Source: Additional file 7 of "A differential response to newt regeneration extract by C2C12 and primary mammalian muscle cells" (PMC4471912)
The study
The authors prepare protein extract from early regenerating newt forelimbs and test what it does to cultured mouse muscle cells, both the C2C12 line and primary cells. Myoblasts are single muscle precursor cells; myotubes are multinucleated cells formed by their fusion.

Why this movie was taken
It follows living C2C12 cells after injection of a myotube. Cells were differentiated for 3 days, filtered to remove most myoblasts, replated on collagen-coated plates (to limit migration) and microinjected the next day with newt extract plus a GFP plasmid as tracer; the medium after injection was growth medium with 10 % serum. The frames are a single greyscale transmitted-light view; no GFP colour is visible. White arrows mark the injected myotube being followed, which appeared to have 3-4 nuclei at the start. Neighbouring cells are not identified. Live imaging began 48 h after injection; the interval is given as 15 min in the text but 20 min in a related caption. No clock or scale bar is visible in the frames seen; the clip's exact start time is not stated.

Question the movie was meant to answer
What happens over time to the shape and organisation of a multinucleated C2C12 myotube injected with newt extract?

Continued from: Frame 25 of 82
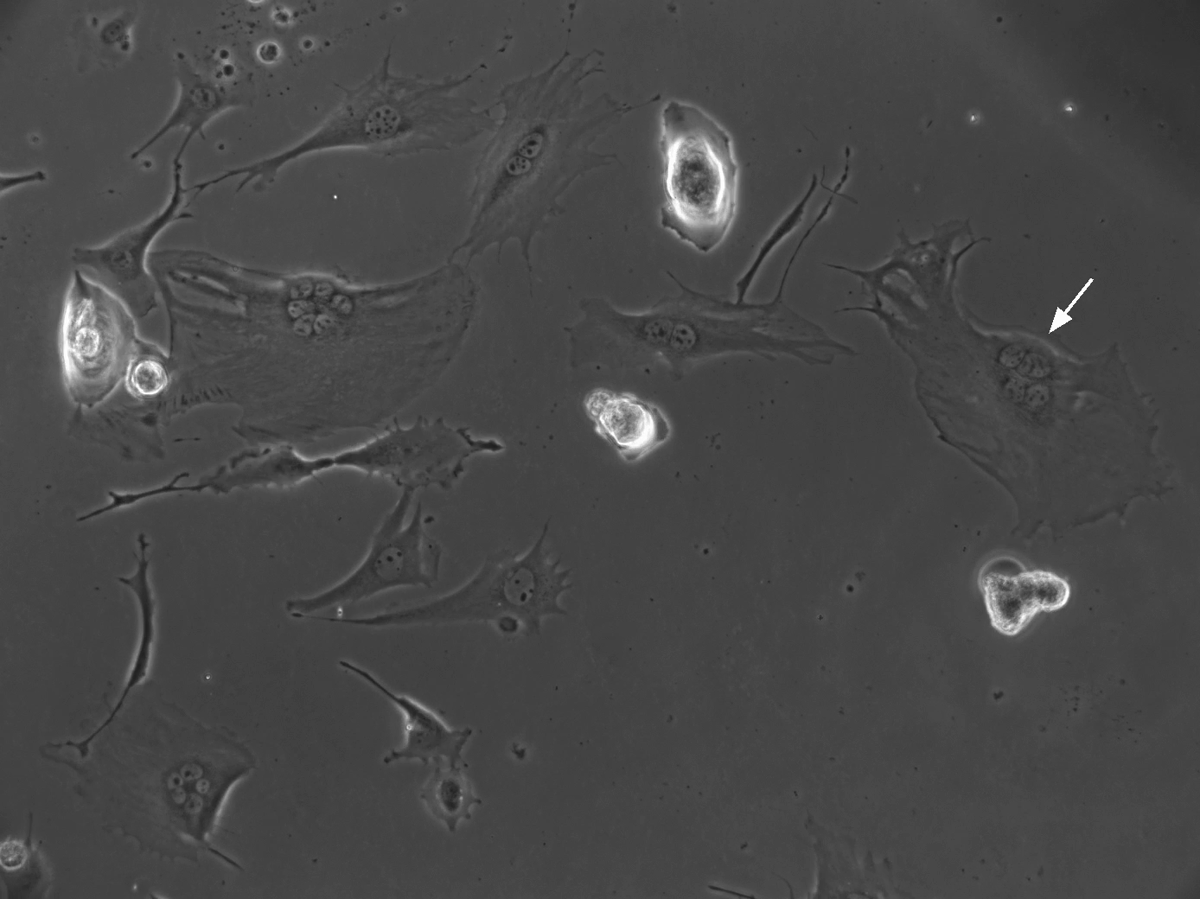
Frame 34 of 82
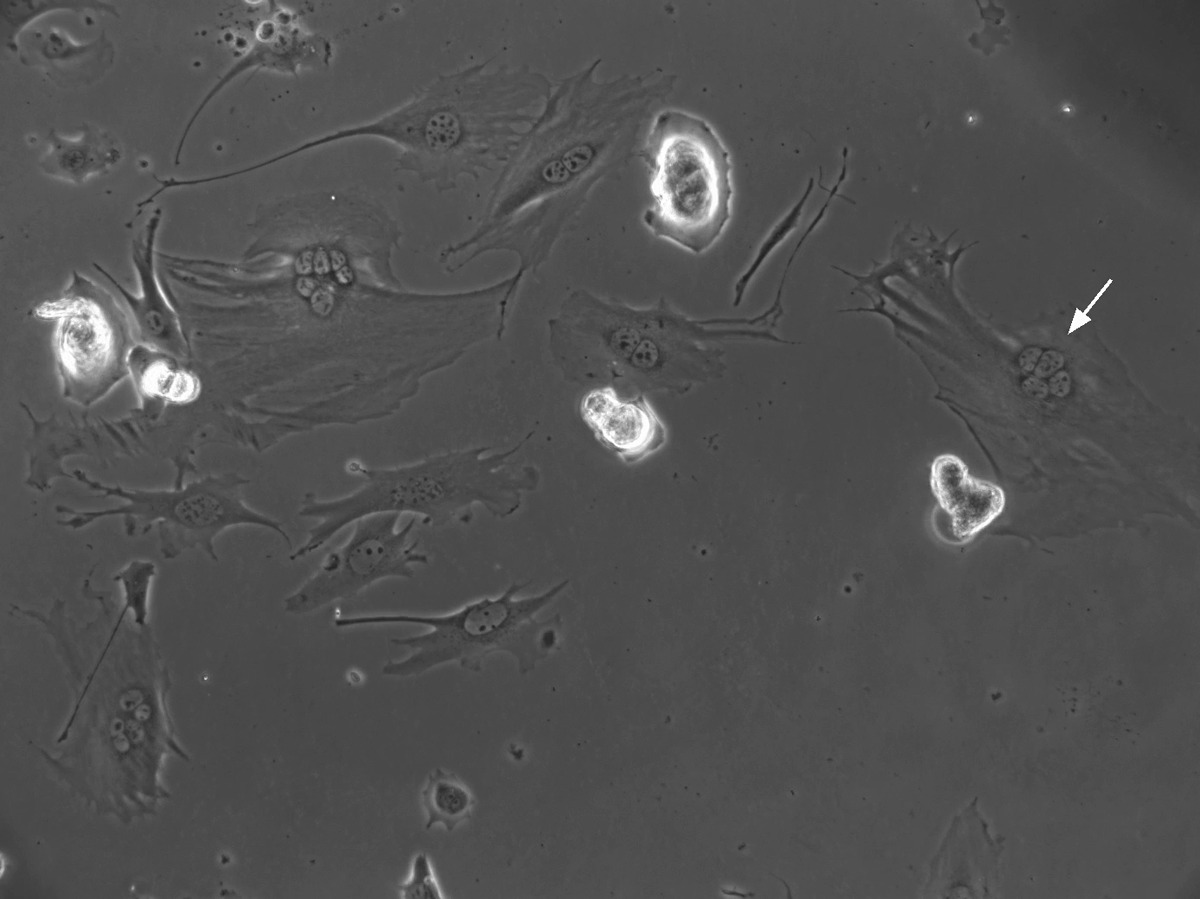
The injected myotube lengthens as one syncytium. Its front and its four tightly grouped nuclei keep moving away from the binucleate neighbour, while its spiky lobe stays anchored, so the cytoplasm between is drawn into a longer trunk with parallel ridges, probably actin bundles under tension. No boundary forms between nuclei, and the narrowed trunk contains none, so this is stretching during migration rather than splitting. Beside the arrow, the taut, concave edge gives way to a thin new lamella, suggesting that Rac-driven actin assembly has locally overtaken contraction.

The large unmarked myotube does the same: a fan of lamella spreads from its concave edge beside the nuclear rosette. This behaviour therefore needs no extract effect.

A rounded, phase-bright clump turns and shifts to the injected myotube's margin. It is probably loosely attached cells or remnants, not something the myotube shed, since it began outside.

The binucleate spindle cell's daughters lose their bridge and flatten, consistent with completed abscission. Each now shows one large oval nucleus with many nucleoli, where their mother had two: the chromosomes of both nuclei have probably been merged and then shared out in one mitosis. The neighbour beside the myotube withdraws its tip, widening the gap.

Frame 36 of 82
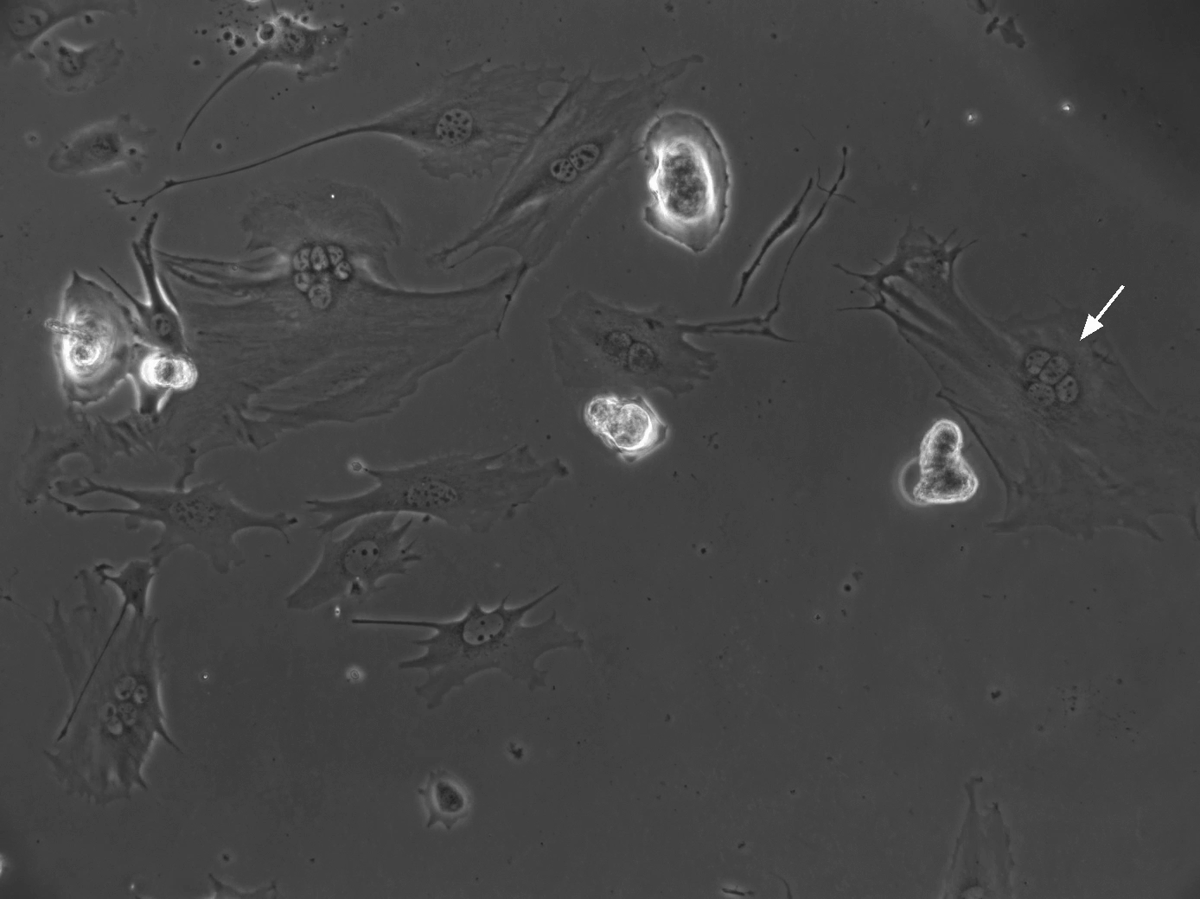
The injected myotube keeps its syncytial organisation: its four nuclei shift only slightly with the sheet, still in one tight group, and no boundary appears between them. Its spiky lobe stays anchored and the ridged trunk remains taut, so the stretched shape is holding. The large unmarked myotube is just as stable.

The bright clump swings round and draws away from the myotube's margin, opening a gap. That brief contact led to no visible fusion, and the movement supports loosely held cells or remnants. The clear, rounded bulge on its side is probably a membrane bleb, which would suit injured or dying cells, though a live cell can bleb too.

Elsewhere, a star-shaped cell with one pale nucleus and two dark nucleoli fans out a scalloped lamella while the tip of its long, thin tail draws in. Protrusion and rear detachment are thus coupled, as expected of a migrating cell. It lies beyond the two recent daughters and is not one of them. The daughters stay spread, each with its single large nucleus.

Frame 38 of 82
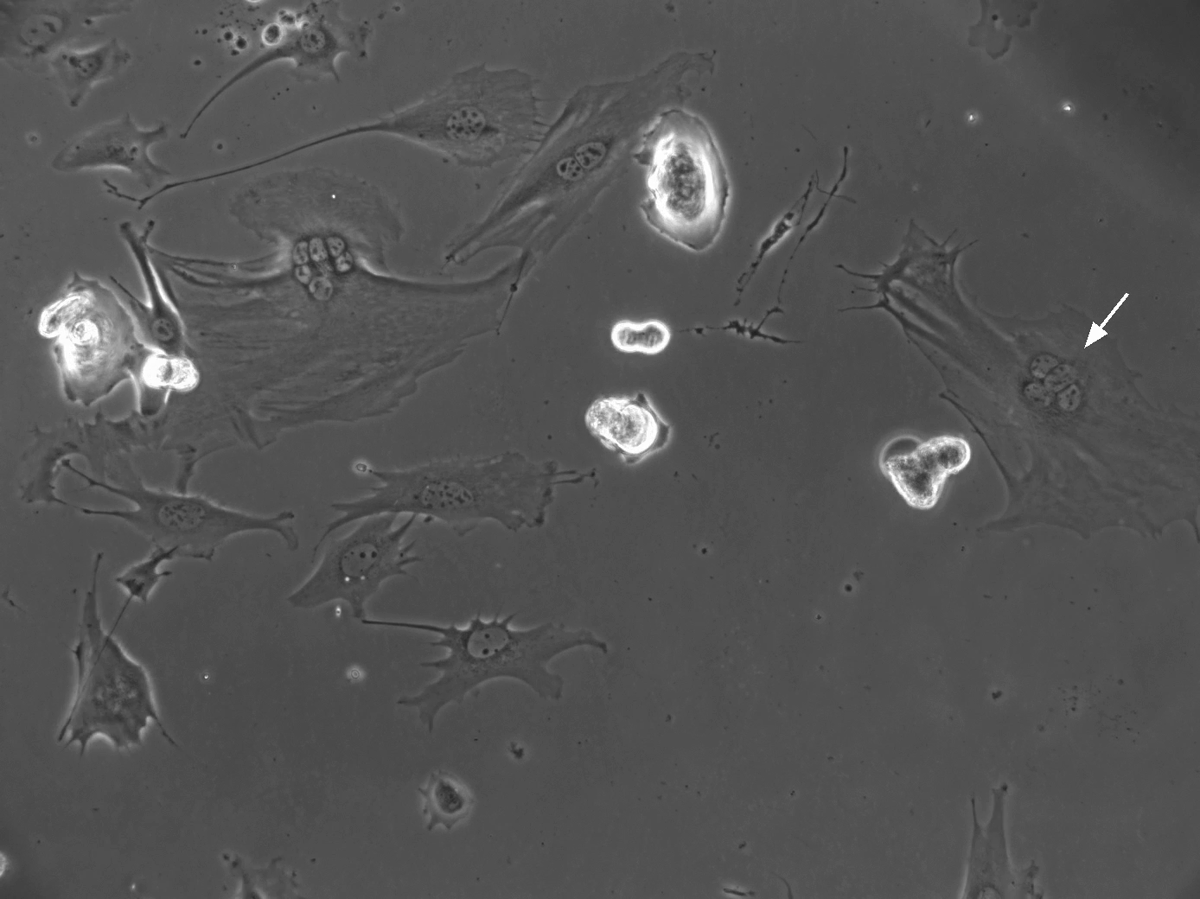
The binucleate neighbour abruptly lets go of the collagen. It is flat at frame 36, with two separately outlined nuclei; one frame later it is a bright, half-collapsed body tethered by a thin strand, and by frame 38 a compact dumbbell. This pace matches the earlier divisions, two of which also began in binucleate cells, so it is probably mitotic rounding with a cleavage furrow starting at the waist. Two nuclei gathered into two lobes, or stress, remain possible; two respreading daughters would favour division. The processes it leaves become thin and beaded, as does the fragment it shed earlier, probably as these remnants lose cytoskeletal tension and support.

A triangular multinucleate cell on the far side of the field, with five or six nuclei, draws in its lamella between frames 37 and 38 and thickens. Its nuclear outlines dissolve together into irregular dark clumps, as happened in the first dividing cell just before it rounded. An unmarked syncytium may therefore be entering mitosis.

The injected myotube stays spread, with four nuclei in one cytoplasm and no splitting.

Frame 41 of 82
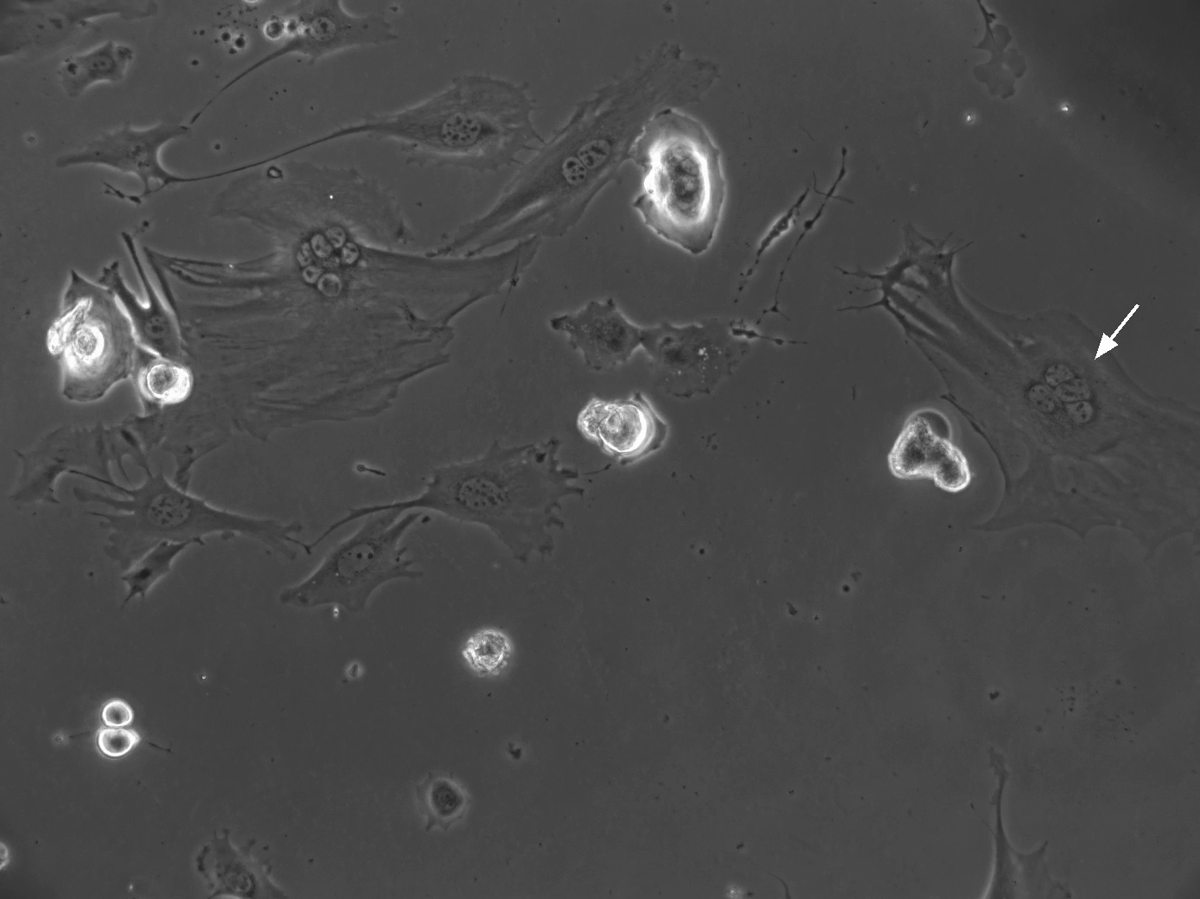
An unmarked syncytium enters division. The triangular multinucleate cell, which held five or six nuclei until frame 37 and lost their outlines at frame 38, rounds into a smooth sphere around one dark mass at frame 39 and splits into two bright bodies by frame 41. All its nuclei have probably entered one mitosis, with a single cleavage sharing the chromosomes between two daughters. Its thread to a small neighbour breaks as it rounds. No injection is marked in this cell, so multinucleation by itself does not bar division here.

The binucleate neighbour also completes division, so its dumbbell was a cleavage furrow. By frame 39 its halves spread on either side of a bright cleft, each with dark, chromatin-like bodies, and by frame 41 they are flat daughters joined by a narrow bridge.

The star-shaped cell behaves differently. Its nucleus, with large nucleoli, still looks interphase at frame 40, yet one frame later the cell is a rough, bright ball without obvious retraction fibres. Apoptotic blebbing is more likely than mitosis; respreading or daughters would overturn that.

Amid this turnover, the injected myotube keeps its nuclei clustered. A faint curved line crosses its sheet beside them, probably a fold or overlapping lamella, but it does not separate the nuclei.

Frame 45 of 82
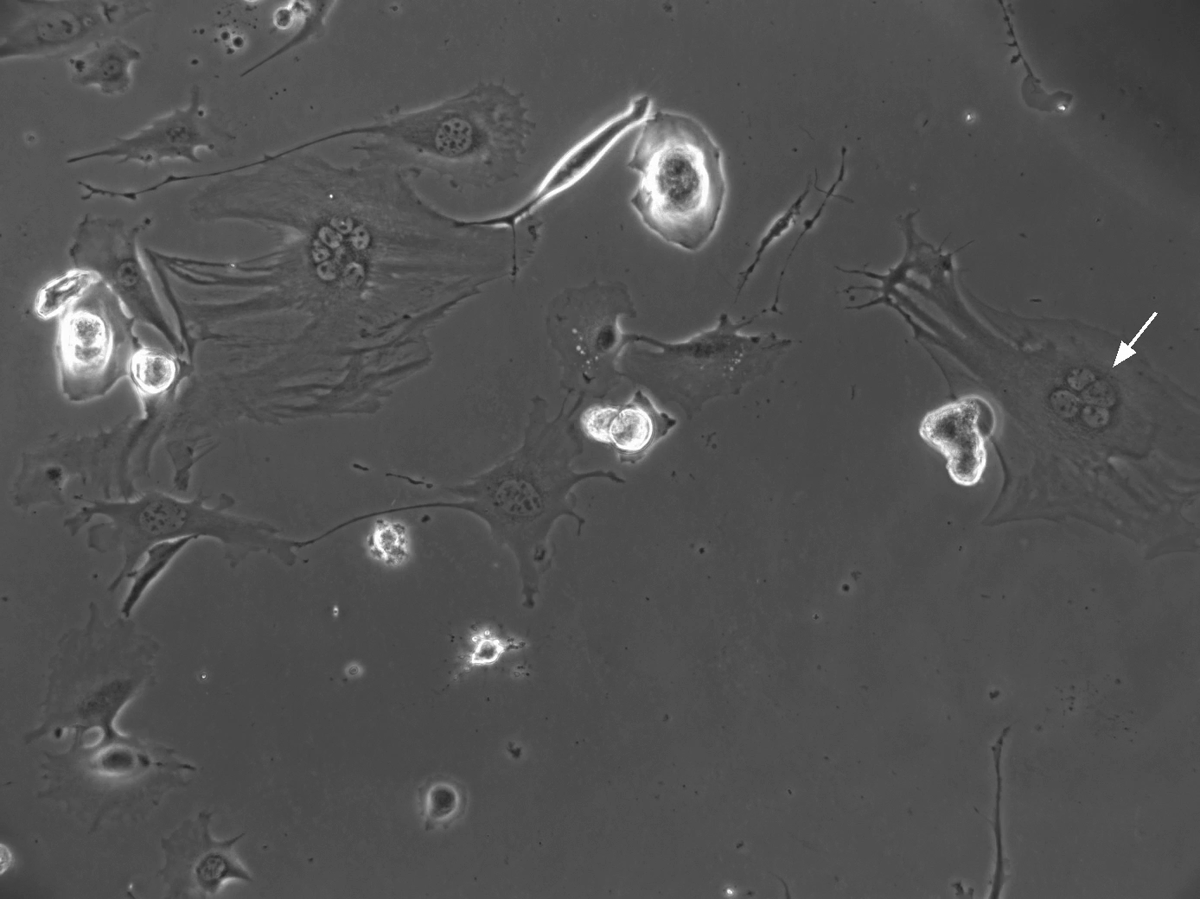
Two unmarked cells collapse abruptly, probably for opposite reasons. The spread cell beside the large unmarked myotube still shows two adjacent, outlined nuclei at frame 44, though their nucleoli have just broken up into fine grains, then contracts into a bright strand anchored at its ends. Earlier binucleate cells retracted this way before dividing, so mitotic entry is plausible, but no daughters are visible yet. In the same interval a flat cell below, with one interphase-looking nucleus, becomes a small, rough, blebbed ball, more like apoptosis, when caspase-driven actomyosin contraction breaks up the cortex. The former star-shaped cell supports that reading: it never respreads but shrinks into a ragged remnant among scattered fragments.

The triangular syncytium's two daughters flatten on either side of a bright cleft, completing division of a cell that began with five or six nuclei. Each now shows one broad dark nuclear region. The binucleate neighbour's daughters spread broad lamellae while still joined by a narrow bridge, so abscission is probably unfinished.

The injected myotube keeps its four clustered nuclei and advances slightly with its rear lobe anchored. The bright clump touches its margin again without visible fusion.

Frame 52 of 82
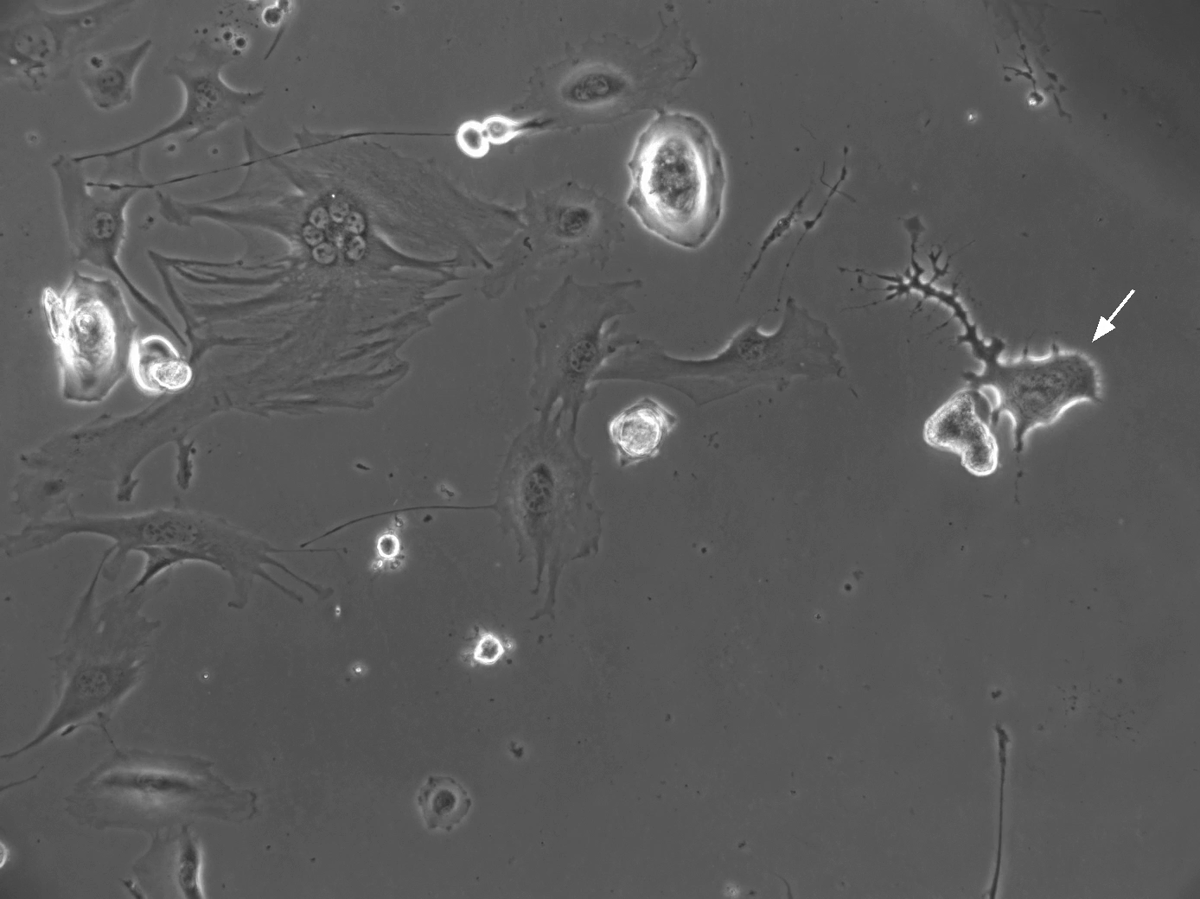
The injected myotube abruptly loses its spread form, probably because its four nuclei have entered mitosis together. It is still a broad sheet at frame 49, with all four nuclei outlined, but one frame later, within about 15–20 min, its lamella has collapsed toward them and every nuclear outline has gone, leaving an irregular pattern of dark and bright patches in thick cytoplasm. By frame 51 a dark, bar-like line crosses this area, possibly aligned chromosomes, and by frame 52 the cell is a small, spiky-edged body. The unmarked five-or-six-nucleus cell lost its outlines and contracted in the same way before dividing. Here rounding is incomplete and no furrow is visible, and DNA is unlabelled, so stress or another form of contraction is not excluded. The ridged trunk thins into a knobbly, branched arm, probably because its cytoplasm drains back while old adhesions hold its tips. No nucleated piece has separated.

The bright strand beside the large unmarked myotube became two flattened daughters, each with one nuclear region, confirming that another binucleate cell divided. The spread cell above that myotube rounds at frame 51 and is a cleaving doublet at 52. The large myotube itself stays spread.

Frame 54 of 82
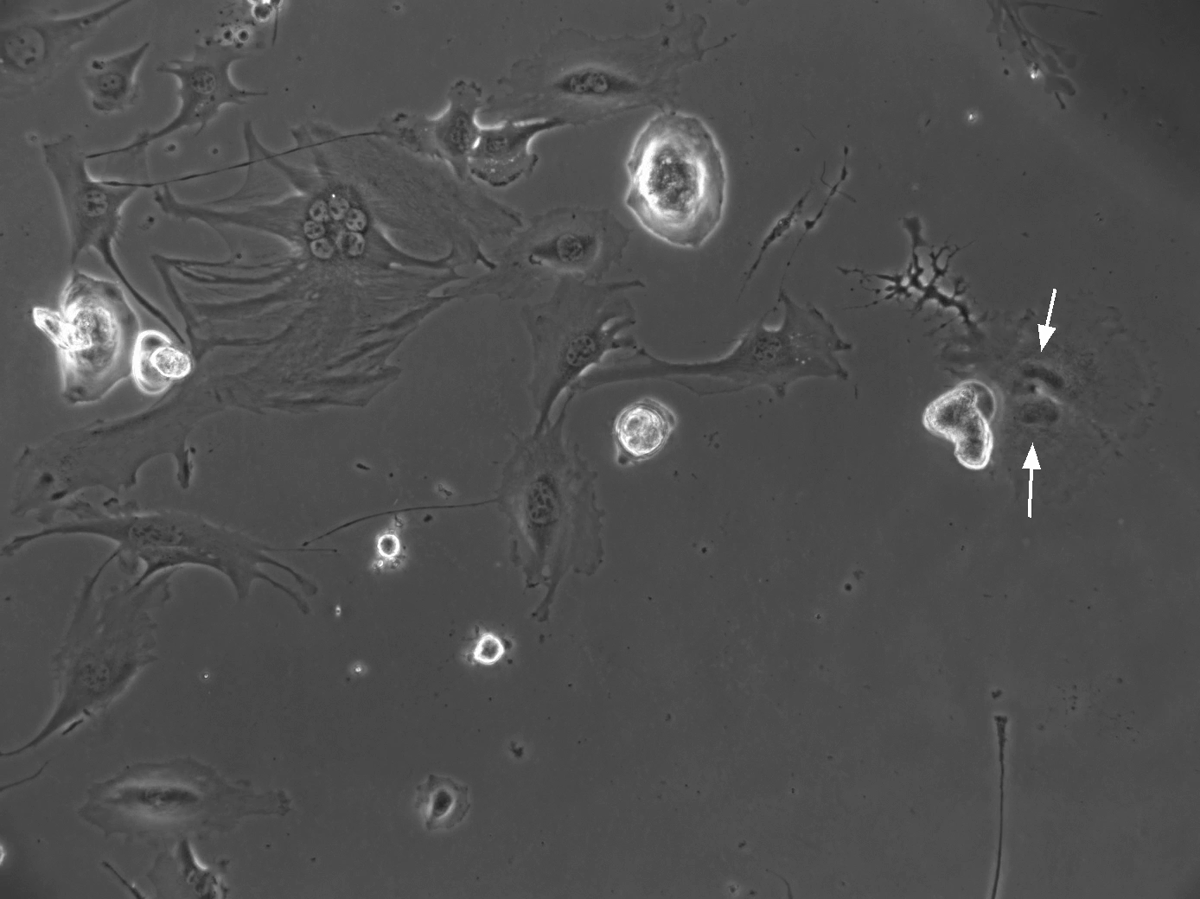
The injected myotube exits its collapse in the way a dividing cell does, and is probably splitting in two. At frame 53 two small dark bodies lie on either side of a bright cleft; by frame 54 they are two dark, roughly parallel bars facing each other across it, now marked by two arrows, and a very thin lamella extends well beyond both. Paired bars flanking a cleft are what separated chromosome sets look like in phase contrast late in mitosis, and the dividing binucleate neighbour showed similar dark bodies at frame 39. From loss of nuclear outlines to paired bars takes about 45–60 min, the same three frames as from outline loss to cleavage in the unmarked five-or-six-nucleus cell. Four nuclei sharing one mitosis and one cleavage is therefore the best reading, though DNA is unlabelled, the cell never became a sphere, and no boundary can yet be traced across the whole sheet.

Rapid respreading needs actin assembly and new adhesions, so early death is now unlikely. The branched arm loses its thick connecting trunk, probably as cytoplasm returns to the sheet.

The doublet above the large unmarked myotube becomes two flattened daughters, while that myotube keeps its nuclear rosette.

